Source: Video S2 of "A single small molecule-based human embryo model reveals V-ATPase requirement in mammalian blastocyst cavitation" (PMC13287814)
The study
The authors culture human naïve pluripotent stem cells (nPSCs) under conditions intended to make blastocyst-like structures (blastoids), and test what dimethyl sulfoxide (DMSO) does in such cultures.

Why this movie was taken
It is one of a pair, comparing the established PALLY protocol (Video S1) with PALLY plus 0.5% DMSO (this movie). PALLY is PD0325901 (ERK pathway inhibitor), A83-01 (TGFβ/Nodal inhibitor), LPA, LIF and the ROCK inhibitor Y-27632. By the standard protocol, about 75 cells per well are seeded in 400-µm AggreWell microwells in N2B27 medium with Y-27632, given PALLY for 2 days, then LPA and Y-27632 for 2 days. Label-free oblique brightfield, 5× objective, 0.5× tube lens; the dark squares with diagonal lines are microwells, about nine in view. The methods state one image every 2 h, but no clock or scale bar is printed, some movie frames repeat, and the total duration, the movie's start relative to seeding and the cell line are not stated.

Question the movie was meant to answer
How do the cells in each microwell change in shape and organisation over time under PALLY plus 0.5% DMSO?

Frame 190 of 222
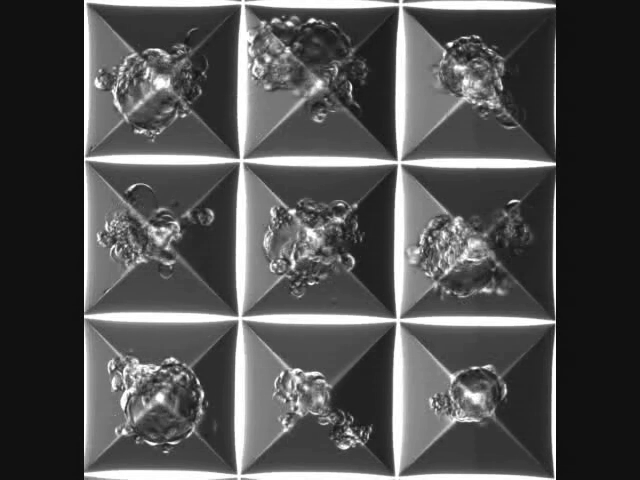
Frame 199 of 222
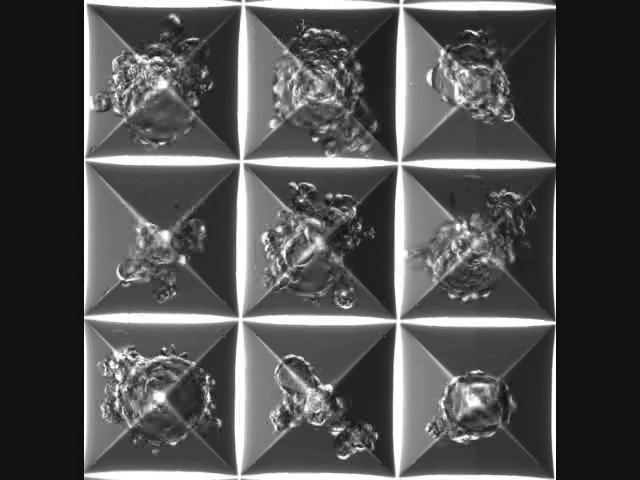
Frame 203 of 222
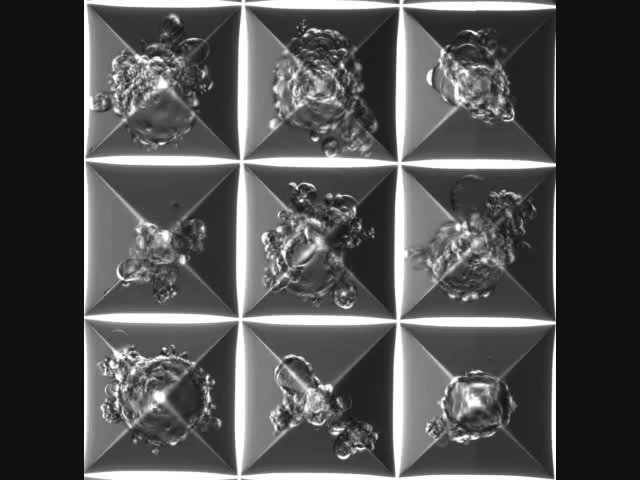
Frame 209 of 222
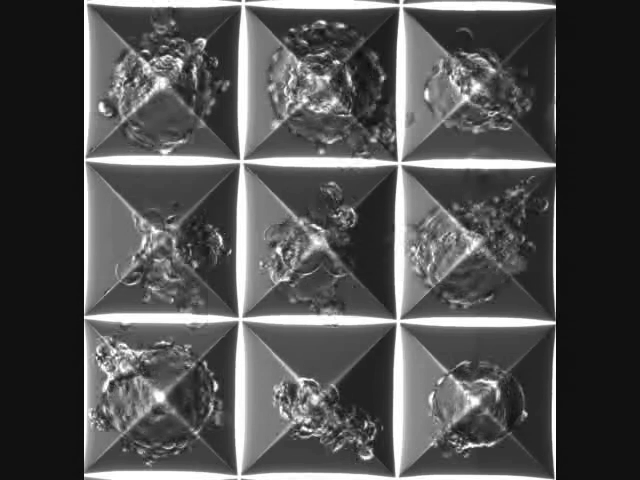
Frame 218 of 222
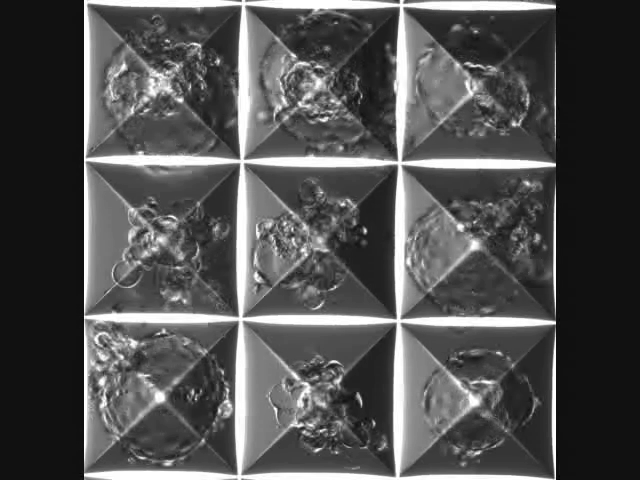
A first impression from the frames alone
Three cysts of different starting size widen by nearly the same absolute amount. Seen/measured in the notes, assuming 400 µm wells: 195 to 325, 140 to 285 and 175 to about 300 µm. These gains of about 130, 145 and 125 µm occur over the same six image steps. At the nominal 2 h per image this is 10-12 µm/h in diameter, or 5-6 µm/h in radius, although volume rises about 4.6-, 8.4- and 5-fold. Inference: a similar radial speed despite different size is what a roughly constant net fluid flux per wall area would give (dR/dt = flux). A fixed pump number per cyst would instead slow radial growth as the cyst enlarges. Keeping the flux constant while the wall thins would need more cells, more pumps per cell or lower back-leak. Growth is not perfectly even between steps (middle-right stalls, then jumps), and n is only three.

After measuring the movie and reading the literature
Similar cyst gains, but no constant growth speed
Four of nine wells held stem-cell cysts that gained a similar width over the last half-day of filming, but only two of the four did so at a near-even speed, so the movie does not show a fixed fluid flow per wall area.

Two limits come first. Fluid flux cannot be tested here, because there is no 3D volume, cell count or inhibitor. And there is no control: Video S1, labelled PALLY without DMSO, matches Video S2 in 9 of 9 wells (correlation 0.998-0.999 at 11 matched frames; different times about 0.8). In the files supplied they are one recording, so at least one label is wrong and nothing here can be credited to DMSO.

Late in the movie, clumps of naive human stem cells become hollow cysts. The first reader saw three widen by nearly equal amounts despite different starting sizes, and proposed constant fluid flow per wall area.

I measured outlines in the sharper copy. The window holds seven distinct images, nominally 12 h, with no stage or focus jump inside it. Assuming a 400-µm well pitch, bottom-left, bottom-right and middle-right grow from 204 to 323, 135 to 264 and 195 to 294 µm: gains of 119, 130 and 99 µm. Top-left gains about 125 µm. So total gains are similar in 4 of 4 measurable cysts, 4 of 9 wells, within about 10 µm of outline error.

Constant speed holds roughly in 2 of 4. Middle-right gains 21 µm in the first half and 78 in the second; top-left 31 and then 94. Exponential growth fits 3 of 4 better than linear radius. Constant volume per hour fits worst in 4 of 4, giving modest support to the reader's argument against a fixed pump number. Against my reading, a shared constant-speed law predicts between-cyst gains best of four laws, resting mainly on one small cyst. Against any law of rising uptake, top-middle, measurable for four intervals, slows slightly (35, 24, 30, 22 µm). In three other wells no steady expansion is seen: one cyst of about 105 µm is lost from view within one interval, and a bubble reaches only about 80 µm.

The paper uses the videos to illustrate expansion and plots endpoint diameters in Fig. S3. I found no growth curve for single blastoids, though its main figures were not viewed. The nearest known result is the zebrafish otic vesicle, with approximately constant flux of about 1 µm/h per luminal area (PMC6773445). In thawed human blastocysts, expansion rate correlates with trophectoderm cell number (PMC6334947).

My judgement: ordinary late blastoid expansion at variable, mostly rising rates. Matched totals over one window do not establish a flux law. A test needs many wells, confocal volumes, cell counts and a verified control recording. The most useful by-product is the duplicated control video.

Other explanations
1. Constant net fluid flux per wall area (reader's reading): about 12%. For: similar gains despite 135-204 µm starts; linear radius fits best in 1 of 4 full-window cysts (bottom-right, rms 3.1 µm). Against: exponential fits better in 3 of 4 (bottom-left 4.8 vs 6.3, middle-right 8.9 vs 11.0, top-left 9.8 vs 12.5 µm); middle-right stalls at 195-202-201 µm, then gains 15-29 µm per image. Top-middle (5 points) is fitted best by decelerating, inverse-radius growth (1.6 vs 2.8 µm).
2. Fixed pump number per cyst, constant volume per hour: about 3%. Against: worst of four fits in 4 of 4 full-window cysts (rms 8.9-18.5 µm); bottom-left volume gain per image rises from 0.7 to 3.9 nl. For: in top-middle it fits slightly better than constant flux (2.6 vs 2.8 µm), a difference too small to count. The reader's argument against this rival has modest support, assuming near-spherical cysts.
3. Shared change in time, such as maturation or late medium conditions: included in the best explanation, not separable. All three listed cysts have a larger step at images 201 to 206 (34, 30, 15 µm) than just before (9, 18, -1); top-left does not (11, 11) and speeds up one image later (33).
4. Geometry: a cyst flattened by, rotating in or rising from the pyramidal well, or a focus effect: about 10% as main cause. No stage or focus jump in the window. Axes of the three listed cysts agree within about 11% in the window, but top-left differs by up to 18% and top-middle by 12%. Flattening along the viewing axis would be invisible.

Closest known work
Nearest, PMC6773445 (opened): zebrafish otic vesicle. Fluid flux per luminal surface area, (dV/dt)/S, was approximately constant at about 1 µm/h from 21 to 45 hpf after a rapid early phase. Same: the proposed rule. Differs: organ, measured 3D volumes, pressure and physiology; here only projected widths. Left as new: only the description that four blastoids gained similar widths in one recording.
PMC6334947 (opened): in thawed human blastocysts early expansion rate correlates with trophectoderm cell number (r=0.558). Differs: re-expansion after thaw, area not radius.
PMC8933899 (opened): hourly blastocoel area in human embryos, expansion rates in µm²/h. Differs: no scaling with size in the passages read.
PMC8791832 (opened): original PALLY blastoids; size 65-200 µm over 4 days with rising cell number, 150-250 µm endpoint, cavity coalescence. No per-blastoid radial speed in the passages read.
PMC12238380 (opened): lumen fusion in MDCK, pancreatic and epiblast cysts with controlled cell number; no matching growth law in the passages read.
PMC8445475 (not opened; abstract seen): hydro-osmotic coarsening theory.

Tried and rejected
Video S1 as the no-DMSO control: rejected, same recording. Used instead only as a sharper copy for measuring.
First automated fitting run finished only one well; rerun with error handling.
First model comparison crashed on missing values; rerun.
Top-right well: two overlapping outlines, not fitted.
Earlier history of bottom-left and bottom-right: cavities form before the window, but defocus near image 183 and the jump at 185 prevent a reliable rate.
Literature searches 18-21, 33-35 and 38 surfaced no blastoid study of radial speed against size by title or opening.

